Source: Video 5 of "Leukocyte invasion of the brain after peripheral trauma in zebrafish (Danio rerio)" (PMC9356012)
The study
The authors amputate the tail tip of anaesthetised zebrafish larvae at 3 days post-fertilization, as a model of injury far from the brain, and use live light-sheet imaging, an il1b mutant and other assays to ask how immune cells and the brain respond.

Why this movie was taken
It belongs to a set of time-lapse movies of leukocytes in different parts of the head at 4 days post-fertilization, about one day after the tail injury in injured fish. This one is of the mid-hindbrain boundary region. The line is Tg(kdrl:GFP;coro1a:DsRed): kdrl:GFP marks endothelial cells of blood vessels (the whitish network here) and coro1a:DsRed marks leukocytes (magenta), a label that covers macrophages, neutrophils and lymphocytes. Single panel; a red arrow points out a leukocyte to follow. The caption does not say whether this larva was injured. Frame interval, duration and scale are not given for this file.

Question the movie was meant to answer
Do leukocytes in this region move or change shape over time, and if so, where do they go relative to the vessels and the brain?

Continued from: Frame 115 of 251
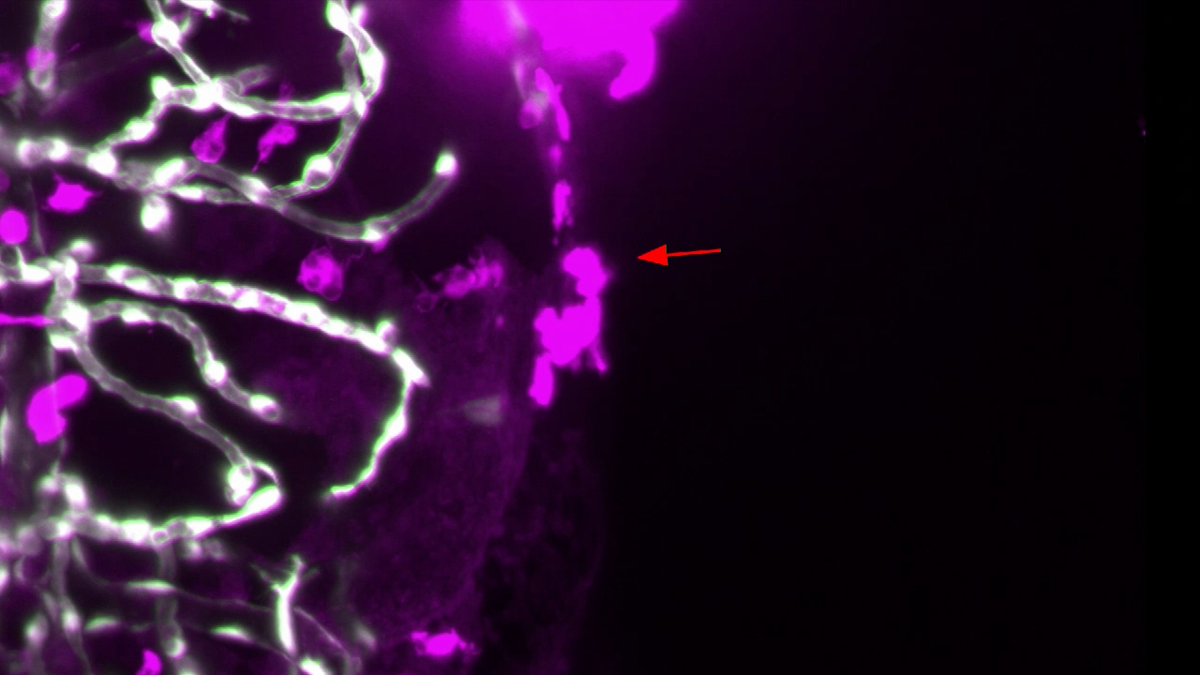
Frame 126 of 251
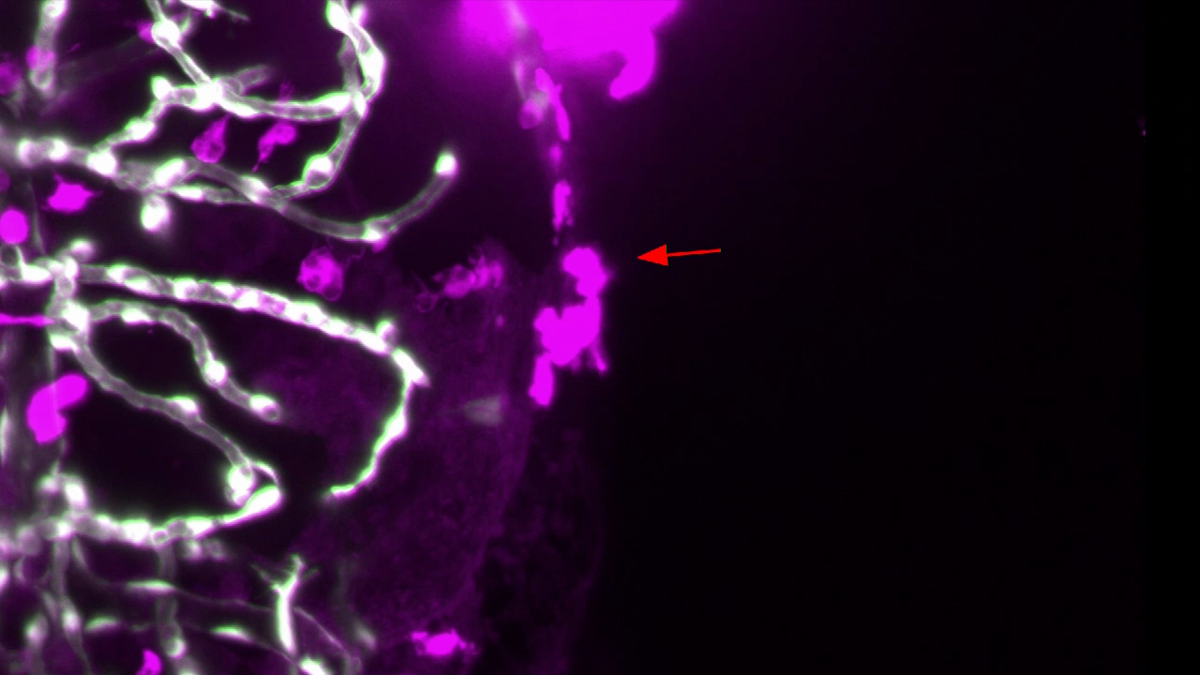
No leukocyte or vessel visibly changes over this interval. The large leukocyte keeps its bent, thickened shape near the midline, the head-margin cluster keeps its hooked arrowed lobe and the outer lobe's straight process, and the two phagocyte-like cells keep their compartments and ring-ended extensions.

Thin processes like these usually remodel faster than cell bodies move, so their exact persistence alongside the motile cells most likely means the same time point is being held. The interval therefore cannot show whether the ring-shaped tips are closing around a target, as phagocytic cups would, or are stable vacuoles. Nor can it show whether the arrowed lobe will separate from its neighbours or move brainward. It remains joined to them at the margin, outside the vessel network.

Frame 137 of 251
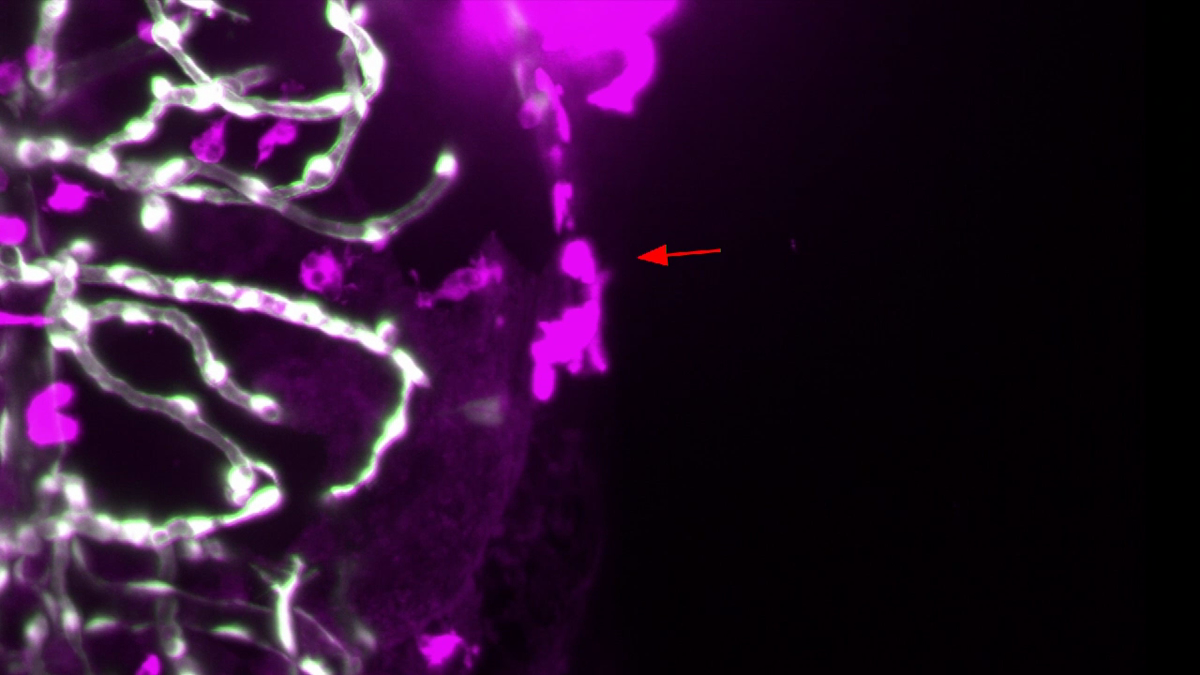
The arrowed leukocyte is pulling away from the cluster at the head margin, which further supports its being a separate cell. It has lost its brainward hook and compacted into a smooth oval, shifting slightly along the margin toward the leukocytes strung there. Only a thin outer strand still joins it to its neighbours, either a trailing tail or a neighbour's protrusion. It is moving along the head's edge, not into the brain. The rest of the cluster flattens against the small oval cell.

The formerly spiky phagocyte replaces its ring-shaped tip with a small forked one. The ring was therefore transient, which argues against a stable vacuole there, but no engulfed target appears. The vacuolated cell withdraws its looped process and puts out short ones toward the margin, consistent with surveying its surroundings.

The large leukocyte draws its bent arms together into a notched, compact body, probably by cortical contraction, with little net travel. The vessels are unchanged, and all of this is one recorded step.

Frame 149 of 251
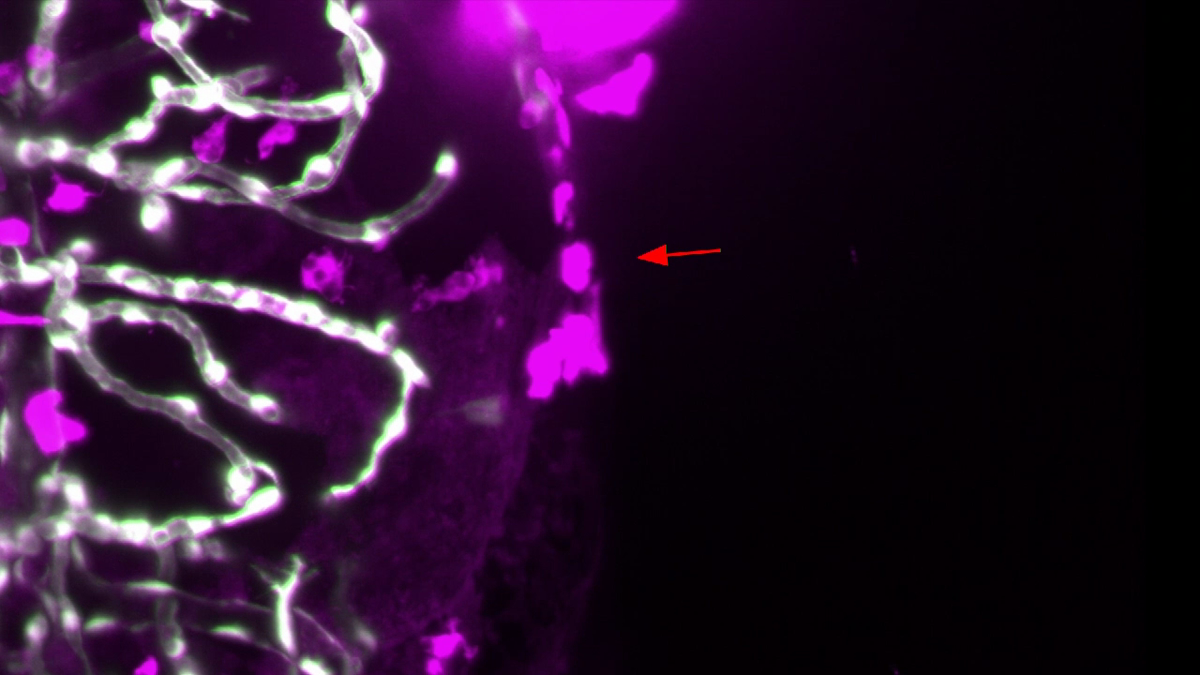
The arrowed leukocyte is now a distinct cell, its body separated by a dark gap from the cluster at the head margin. It barely travels, only lengthening slightly as a smooth oval. The gap opens mainly because the cluster pulls back and gathers into a denser body, taking in the small oval neighbour. The thin strand stays with the cluster and ends beside the arrowed cell, so it looks more like a neighbour's process than the arrowed cell's tail. A fine, dim tether remains possible. Loss of adhesion plus cortical contraction could explain this, and neither partner enters the brain.

Rostrally, a hooked, leukocyte-like body at the back of the eye comes free of the very bright signal there as a compact wedge, so a motile cell was probably hidden in that glare. The formerly spiky phagocyte keeps small forks at its brainward tip, while a curved edge now separates a large rounded compartment from the body behind it, the first hint that two cells may overlap there. The large midline leukocyte shortens its upper arm, so its notch opens out, and it pushes a blunt lobe away from the midline, suggesting a new front without clear net travel. All this happens in one recorded step, while the vessels stay put.

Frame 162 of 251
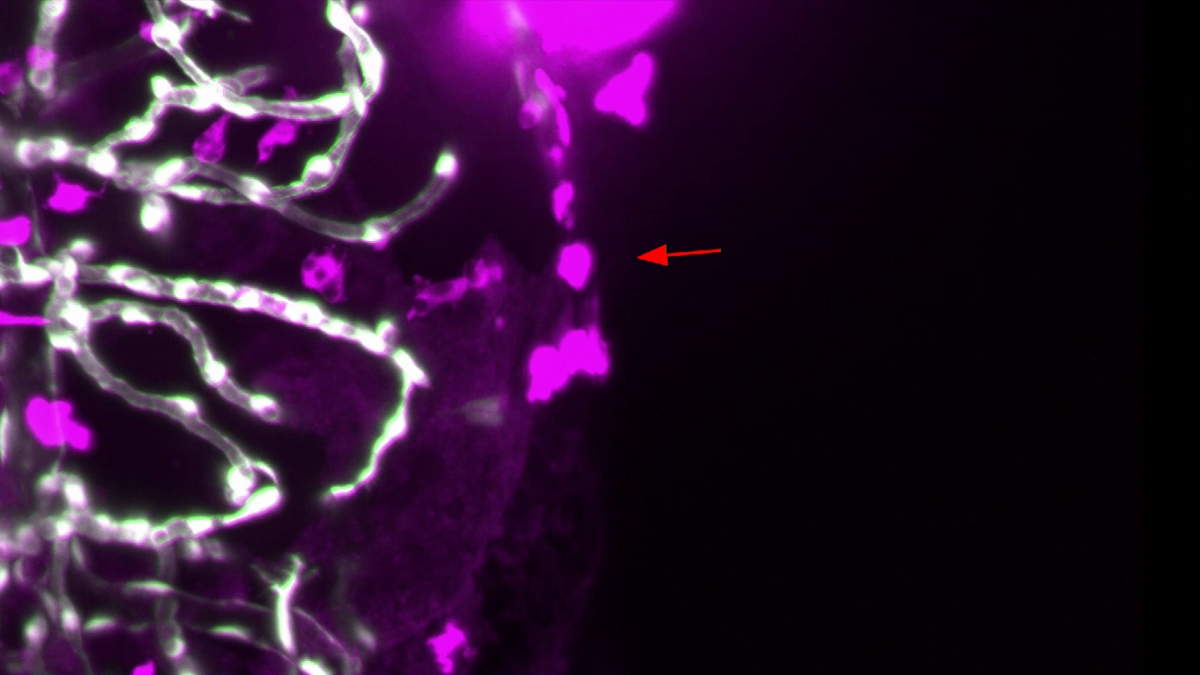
The head-margin leukocytes finish separating mainly because the cluster contracts, not because the arrowed cell migrates. The outer strand, now dim and shortened, has largely drawn back toward the cluster, supporting the view that it was a neighbour's process. Faint parallel lines still cross the wider gap and could be thin tethers or tissue borders. The arrowed cell keeps its place, broadening and tapering toward the cluster, perhaps as its rear relaxes after losing contact. The cluster settles into two rounded lobes, at least two cells if each lobe is one, and neither partner moves toward the brain.

The formerly spiky phagocyte stretches its brainward half, with a small forked tip, and a narrow waist now sets that half off from the half that stays put. Its main rounded compartment elongates with the stretched half. Two touching cells beginning to part, or one cell being drawn out in two, would both look like this. The vacuolated cell stays put but loses many short processes. The midline leukocyte extends its blunt lobe farther from the midline, supporting a new front, while its main body barely travels. All this is one early recorded step, then held images; the vessels are unchanged.

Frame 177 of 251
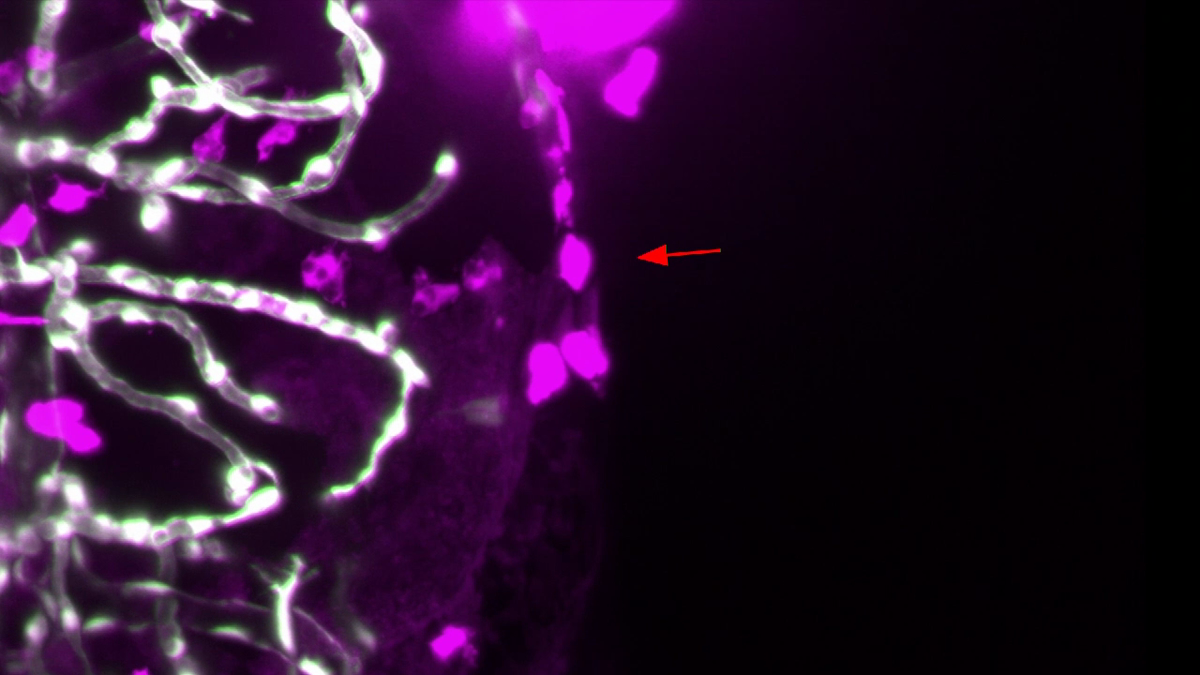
The head-margin cluster now resolves into at least two leukocytes, supporting the earlier reading of its two lobes. A narrow cleft separates a smooth oval cell on the brain side from a wedge-shaped outer cell, probably as contact loosens and each cortex contracts. The arrowed cell stays put but lengthens along the margin, with faint strands still crossing the gap. None enters the brain.

The formerly spiky phagocyte has become two compartment-bearing bodies with a dark gap between them. The earlier stretched, forked form may therefore have been two touching cells; a bridge too thin or dim to see, or a recent division, cannot be excluded.

The large midline leukocyte extends its newer lobe farther from the midline, and a faint seam now crosses it, so a fold or a second overlapping cell is possible. The vacuolated cell reworks its short processes in place, while a caudal leukocyte retracts its spikes and compacts. All this is one early recorded step; the vessels hold their course.

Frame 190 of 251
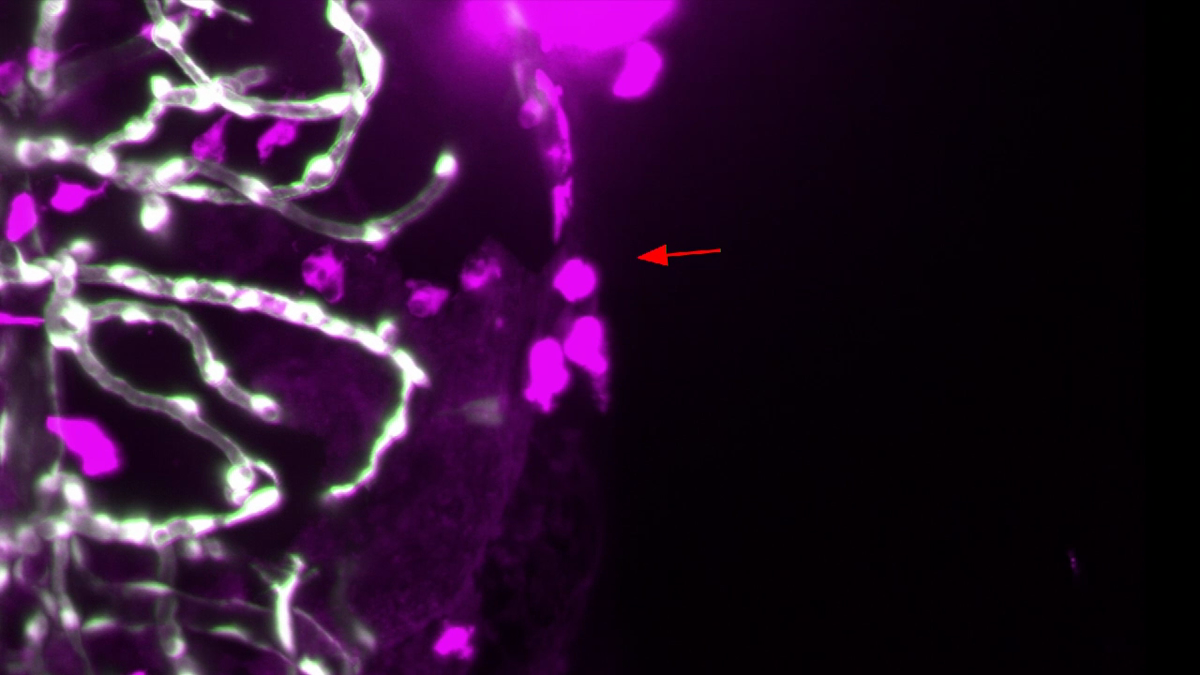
The large midline leukocyte turns its newer lobe into a leading front and crawls away from the midline. Its notch and seam first vanish into one smooth, elongated body, which makes a folded single cell more likely than two overlapping ones. The front then broadens while the midline end narrows to a tail, consistent with actin-driven spreading ahead and contraction behind. It moves through the space between vessels without visibly deforming them.

At the head margin, the arrowed leukocyte and the cluster approach each other. The arrowed cell shifts toward the cluster and rounds up, while the outer cluster cell pushes its front toward the arrowed cell and leaves a narrow trailing point behind; the gap shrinks to less than half. The brain-side cluster cell lengthens along the edge, and the marginal neighbour on the other side sends a tapered tip toward the arrowed cell. None enters the brain.

A rostral midline leukocyte that had crept caudally now turns back toward the vessel it left early on. The nearer of the two compartment-bearing bodies compacts into an oval and the gap widens, strengthening the two-cell reading. The vacuolated phagocyte stays put. These changes span two recorded steps.

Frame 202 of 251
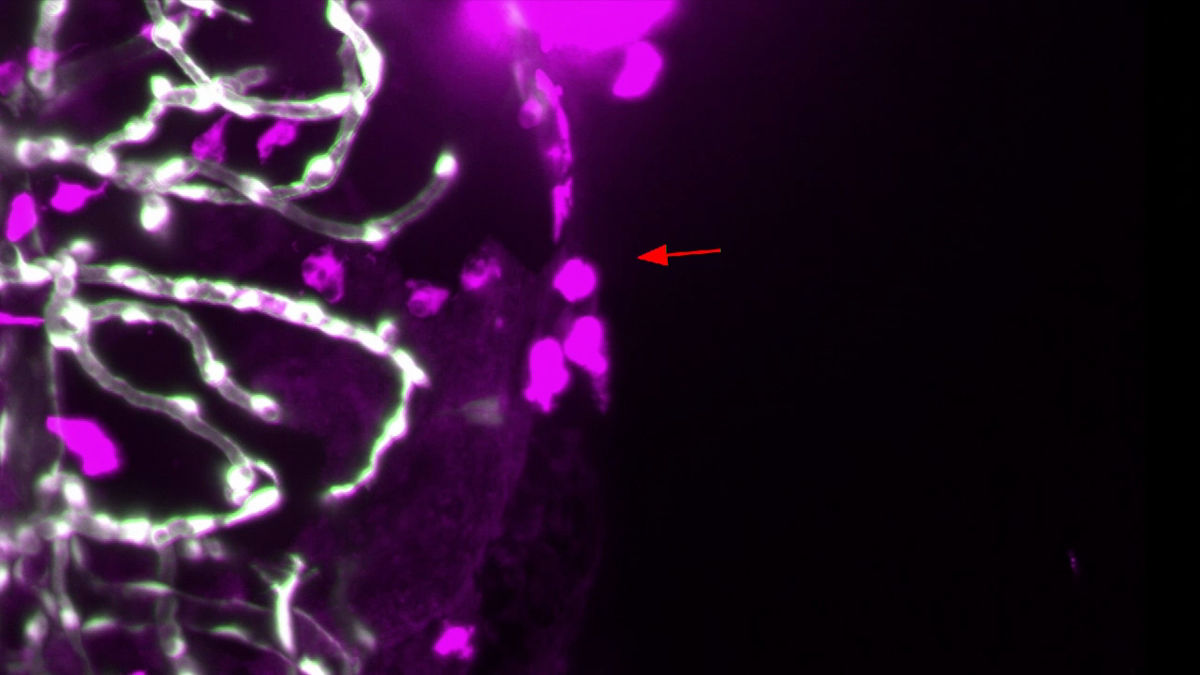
No leukocyte or vessel visibly changes over this interval. The midline leukocyte keeps its broad front and narrow tail, the arrowed leukocyte stays rounded at the head margin with the same narrow gap to the two cluster cells, and the trailing point on the outer cluster cell neither retracts nor extends. The compartment-bearing phagocytes also keep their outlines.

Trailing points and broad fronts are usually short-lived in crawling leukocytes, so their exact persistence most likely means one time point is being held, not that the cells have stopped. The interval therefore leaves open whether the arrowed cell will rejoin the cluster or contact the tapered tip of its other neighbour, and whether the midline cell will keep crawling away from the midline. The arrowed cell is still at the margin, with no sign of entry into the brain.

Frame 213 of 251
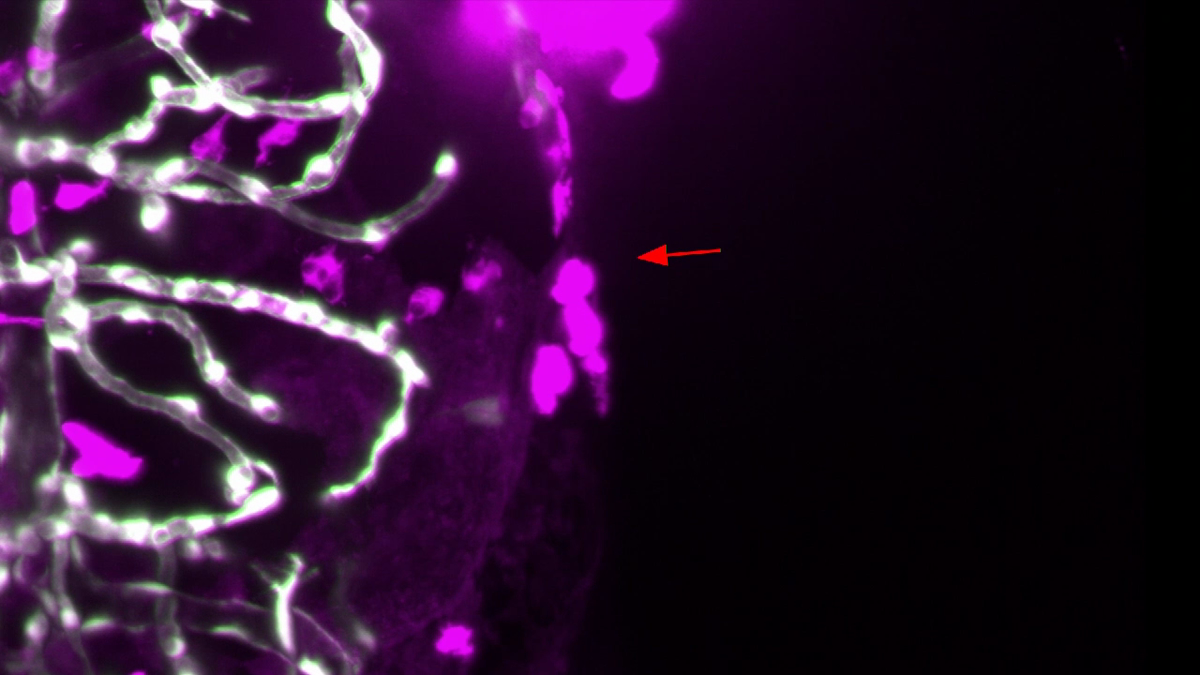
The marginal leukocytes re-form contact, and this time the outer cluster cell does most of the closing. It stretches along the head's edge until its front meets the arrowed leukocyte, which stays almost in place, while a narrow trailing point remains behind. This answers the open question of whether they would rejoin and suggests repeated, reversible touching, probably by actin-driven extension; overlap in depth cannot be excluded. The brain-side oval cell smooths and now stands apart from its former partner. None enters the brain.

The midline leukocyte keeps crawling away from the midline. Its front advances and spreads, its tail draws clear of the thin midline vessel, and a notch makes it wedge-shaped, as when a crawling cell broadens its leading edge unevenly. The vessels keep their course.

Among the settled phagocytes, the vacuolated cell stays put, and the nearer compartment-bearing body reshapes slightly. A rostral leukocyte between vessels sends out a thin process. All this is one early recorded step, then held images.

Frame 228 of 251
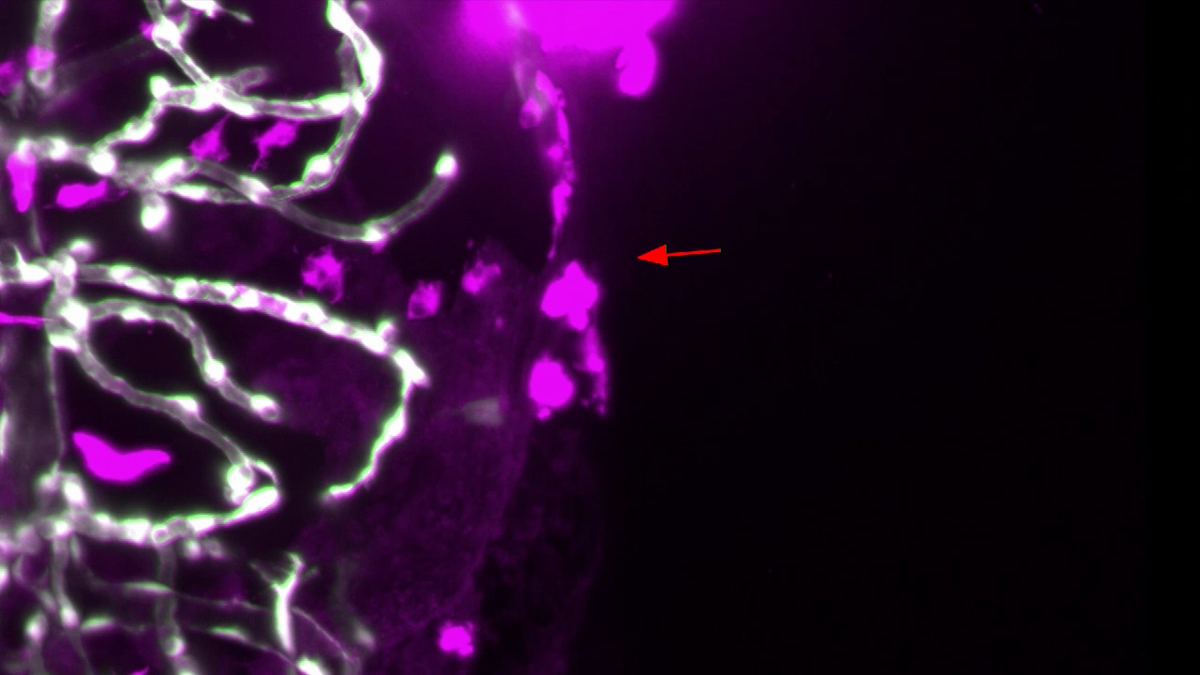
The marginal leukocytes draw together at the arrowed end of their cluster. The arrowed cell and the outer cell first merge into one wedge with a shared outline. Most of the labelled mass then gathers into a compact, lobed body, leaving a thin, ragged strand along the head's edge. This fits the outer cell pulling its bulk forward over or against the arrowed cell while its rear lags, but the label cannot separate overlap from tight contact. The brain-side oval cell forms a short tail, then rounds up with small knobs at its edge, while the neighbour on the far side extends a slender process toward the arrowed body. None enters the brain.

The midline leukocyte keeps crawling away from the midline, its front advancing farther than its rear so that it stretches into a bent crescent, probably by actin-driven protrusion ahead of slower rear retraction. The more rostral midline leukocyte keeps heading back rostrally, elongating until its tip again overlaps the vessel it left early in the movie; such a there-and-back path fits patrolling better than travel toward a fixed target. The vacuolated phagocyte stays put, and the vessels hold their course. These changes span two recorded steps.

